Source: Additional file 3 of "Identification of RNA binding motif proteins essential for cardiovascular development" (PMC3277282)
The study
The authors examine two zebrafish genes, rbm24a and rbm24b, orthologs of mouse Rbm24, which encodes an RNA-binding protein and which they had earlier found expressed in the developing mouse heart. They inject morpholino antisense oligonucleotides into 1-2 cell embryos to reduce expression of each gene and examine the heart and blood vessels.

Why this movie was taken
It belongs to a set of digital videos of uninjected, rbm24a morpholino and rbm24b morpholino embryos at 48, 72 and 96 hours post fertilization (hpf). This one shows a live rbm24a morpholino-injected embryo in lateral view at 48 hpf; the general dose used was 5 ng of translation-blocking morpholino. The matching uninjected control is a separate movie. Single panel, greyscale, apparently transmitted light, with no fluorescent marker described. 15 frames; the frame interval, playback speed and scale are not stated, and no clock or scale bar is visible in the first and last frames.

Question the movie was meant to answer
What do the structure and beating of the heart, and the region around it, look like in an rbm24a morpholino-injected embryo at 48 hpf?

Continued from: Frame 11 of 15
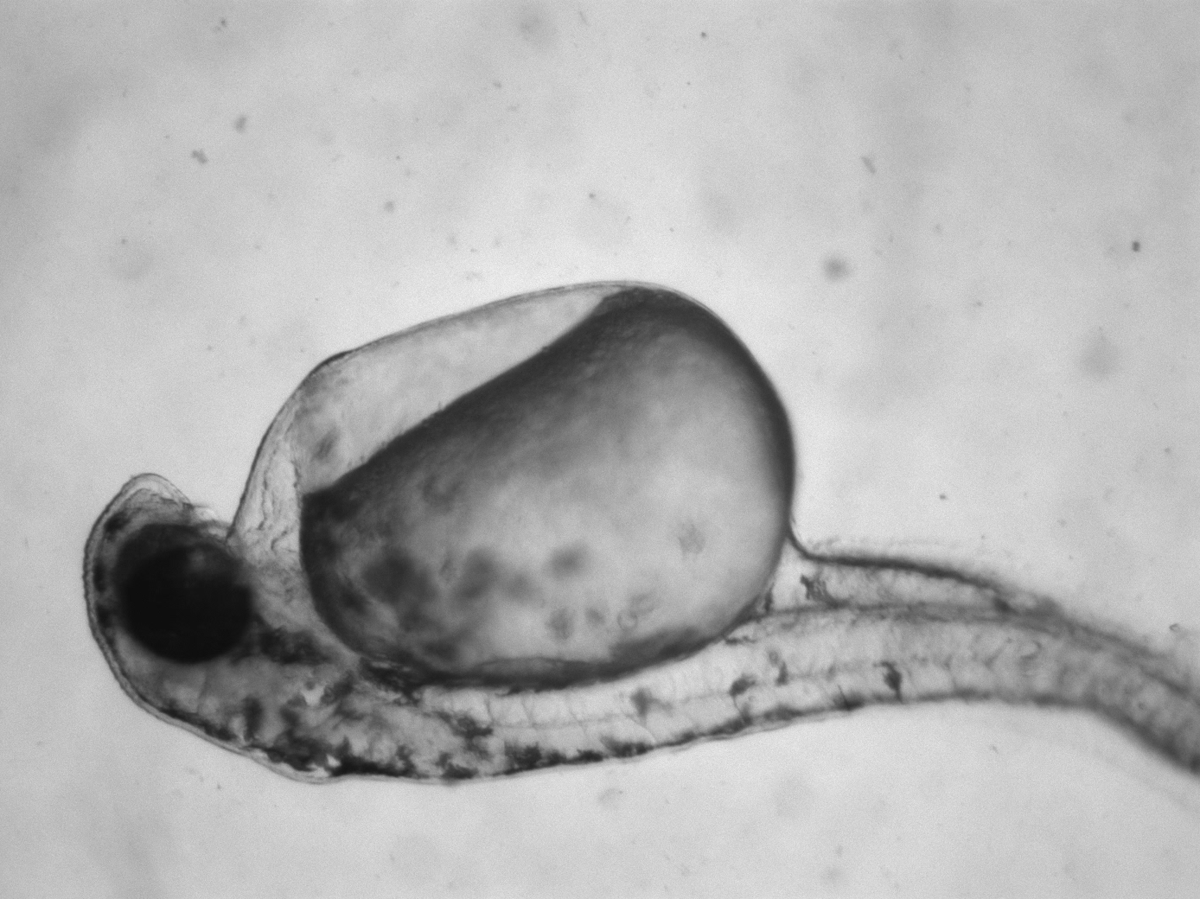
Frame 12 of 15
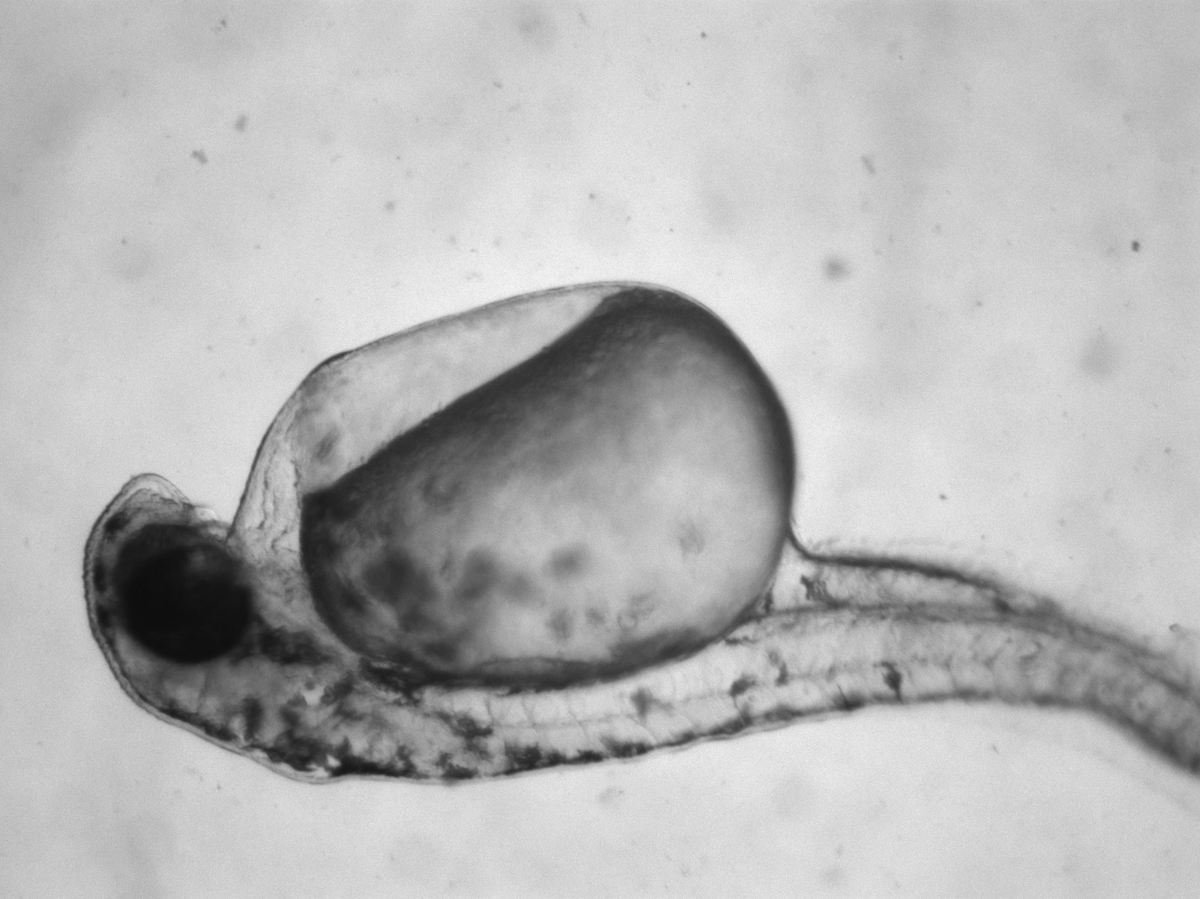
The heart wall returns to the shape it had in the first frame. The folds of the strands now line up with that frame about as closely as the still tissue around them does, after having departed from it clearly in between. Movement away, a pause and a return make a cycle, so this heart is probably beating, slowly and feebly, about once in eleven frames. The return is seen only in the heart region, which argues against focus change or drift. Nothing shows that blood is driven: no chamber empties and the pericardial wall is not tugged.

The trunk offers a useful comparison. In other work, reducing Rbm24 also disturbs skeletal muscle formation, including the zebrafish somites (PMC7773828), yet here the trunk muscle blocks have formed with regular boundaries. The heart may depend more on rbm24a, or remaining protein or rbm24b may suffice in the trunk. Ordered blocks do not prove working muscle: the motionless trunk could reflect weakness, anaesthetic or rest.

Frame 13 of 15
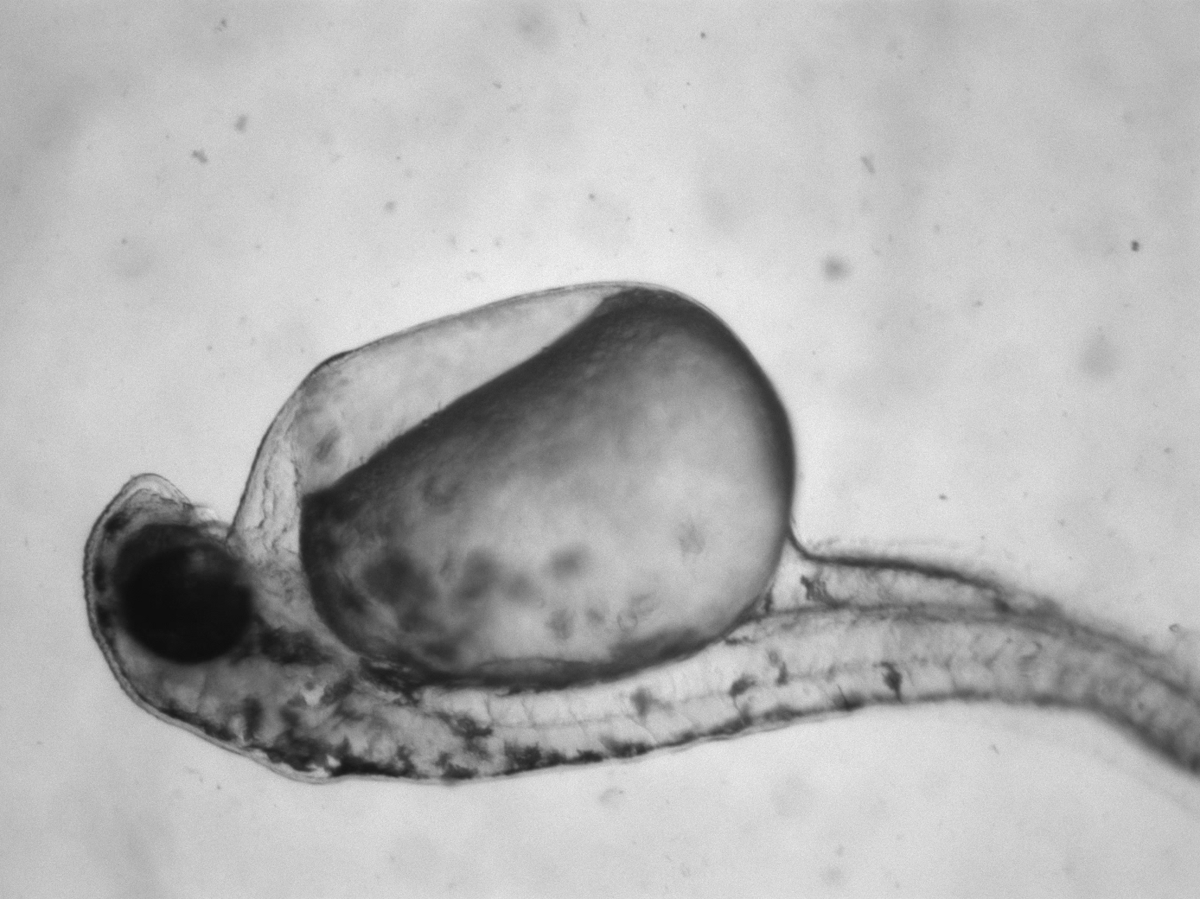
The heart starts a second cycle. The central crease darkens and the folds near the head bend and slide as they did between the first two frames, so the same movement is beginning again in the same place. Repetition makes a weak heartbeat much the best explanation, while pigment cells, body wall and yolk nearby stay still. The stroke remains tiny, and no volume is seen to move.

If so, some muscle cells can still be excited in turn and shorten, so pacemaking and the coupling of excitation to contraction are not wholly lost. The failure then lies in force, rate or filling. Faulty handling of muscle transcripts without rbm24a could weaken the contractile filaments. In other zebrafish work, partial loss of cardiac troponin T both slows the heart and weakens its contraction (PMC3825550), so weak sarcomeres and a slow rate can go together. This movie cannot tell which step fails.

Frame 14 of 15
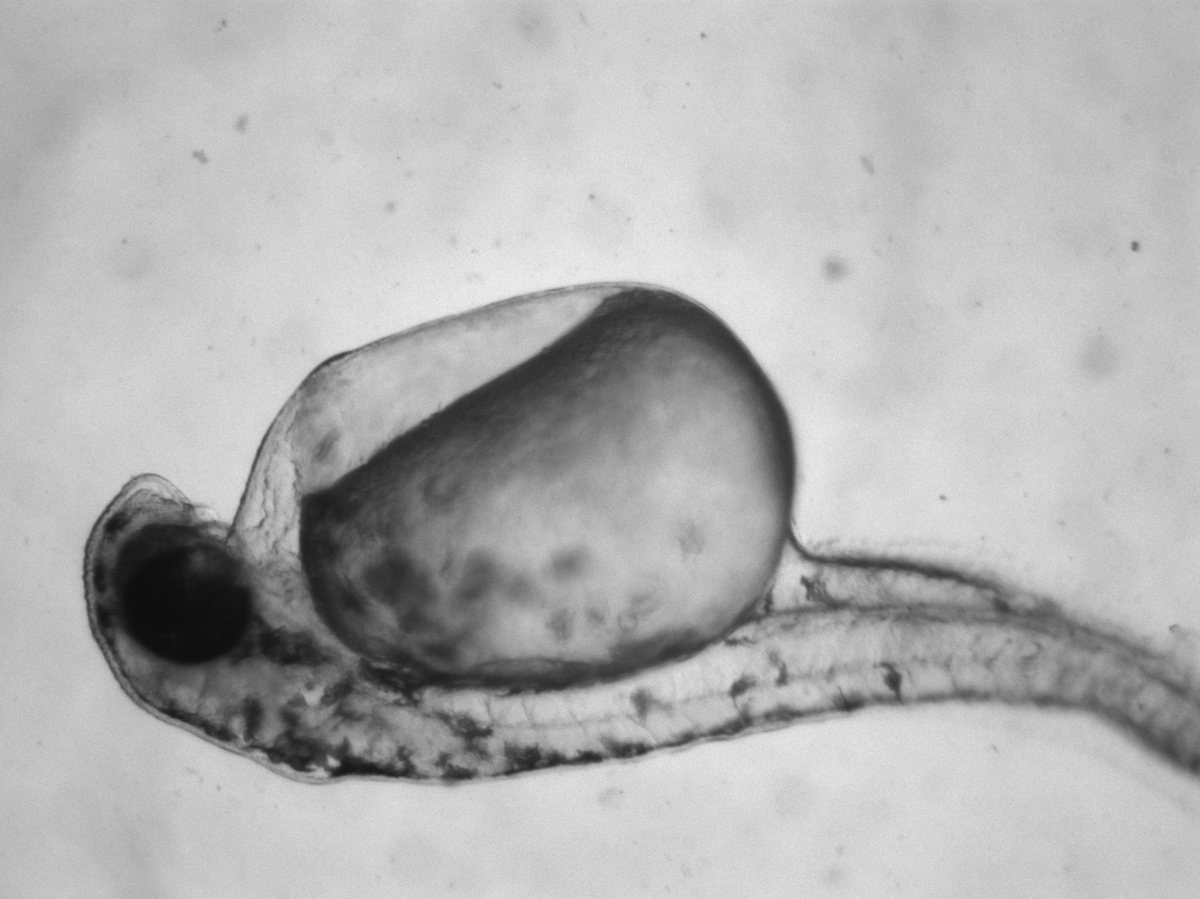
The heart continues the second cycle. The strands shift through the middle and toward the yolk, and their folds now match those of frame 3, so the sequence repeats in the same order and at about the same pace. That gives strong support to a slow, weak beat and makes a chance focus change unlikely. Still nothing pulls on the yolk edge or pericardial wall, and the yolk surface shows no moving blood cells, so there is no sign of effective output.

The feeble beat describes function, not cause. It fits heart muscle weakened by loss of rbm24a. The small head could reflect general delay or morpholino toxicity, although other work found small eyes and cardiac oedema both after rbm24a knockdown and after targeted mutation (PMC7909789). Separating these here would need the uninjected control and, ideally, rescue with rbm24a RNA that the morpholino cannot bind. This embryo alone cannot show specificity.

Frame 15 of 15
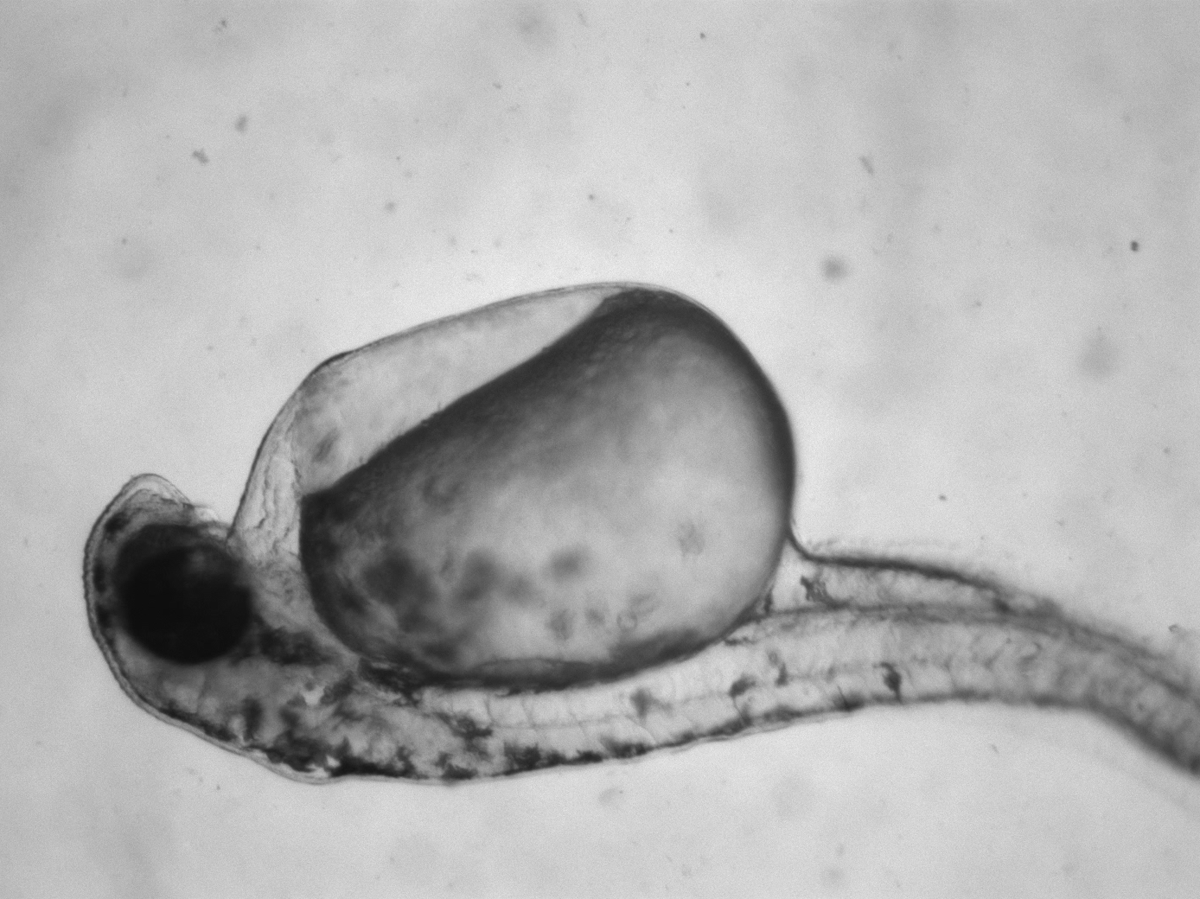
The heart ends the movie partway through its second cycle, with its folds matching frames 4 and 5. Over the movie it has completed one full cycle and about a third of another, a slow beat of roughly eleven frames, confined to the strands between head and yolk and no more than a few hundredths of the eye's width in size. No chamber is seen to empty and no blood can be followed, so it beats without visible output. The unknown frame interval prevents a rate in beats per minute.

The beat, and a trunk that stays clear with sharp muscle-block boundaries where dying zebrafish tissue usually turns cloudy and granular, show an embryo still alive, probably sustained by diffusion. Reduced rbm24a could cause the weak stroke through poorly contractile heart muscle, with oedema and stretching following, but the movie shows neither that sequence nor the molecular step.

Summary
In a normal 48 hpf zebrafish, the atrium receives blood crossing the yolk and the ventricle drives it toward the gill arches and body. In this rbm24a morphant the heart still beats, slowly and feebly, but shows no visible output. In frame 1 clear fluid already distends the pericardial cavity and the front of the yolk is flattened. Thin, folded strands, probably a stretched heart with its lining membranes, run between head and yolk. Their folds move from frame 1, pause around frames 4 and 5, shift most around frames 6 to 9, settle by frame 11 and regain their first shape at frame 12; frames 13 to 15 then repeat frames 2 to 4. Nearby wall, yolk and head tissue show no such cycle. No chamber is seen to empty and no blood cells can be followed. The trunk stays clear, with ordered muscle blocks, so the living embryo is probably supplied with oxygen by diffusion.

Other work links Rbm24 to muscle transcript splicing and sarcomere assembly (PMC5359592), so weak heart muscle, followed by oedema and stretching, is plausible. The movie shows only the end state. Elapsed time is unknown.

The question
The movie answers much of this. For structure, every frame shows severe pericardial oedema and thin strands where a compact, looped heart would be expected, although heart wall and membranes cannot be told apart. The head and eye also look small. For beating, one cycle takes about eleven frames, with excursions of only a few hundredths of the eye's width and no tug on the yolk or pericardial wall. In the uninjected 48 hpf movie the looped heart changes shape far more and repeats about every three to four frames. If the two were recorded at the same frame rate, this heart beats about a third as often, but the intervals are not stated. One full cycle cannot show whether the rhythm is regular, and one embryo cannot show that the effect is specific to rbm24a.

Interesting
First, the heart moves in sequence without moving visible blood: the folds near the head shift early in the cycle and those nearer the yolk later. Excitation probably still spreads, while force or filling fails. Confidence is high that the heart region cycles, low in the order of activation. High-speed imaging of *myl7*:GFP with a calcium indicator would show whether a normal wave of excitation meets weak muscle.

Second, no pool of blood is obvious, although early red cells form without a heartbeat. Few may have been made, or they may lie out of focus or outside the view. Confidence is low. Haemoglobin staining or a *gata1* reporter would count and locate them, and comparison with unbeating *tnnt2a* morphants would show whether lack of flow alone explains it.

Third, looping and beating may fail separately. *silent heart* embryos never beat yet loop their hearts (PMC406391), so the unlooped shape here may not follow from a weak beat alone. Confidence is low, because swelling could also pull a loop straight. Imaging the heart before oedema begins, in a genetic mutant and with morpholino-resistant RNA rescue, would test it. The yolk extension beneath the trunk also looks thinner than in the control, which could reflect delay or toxicity.

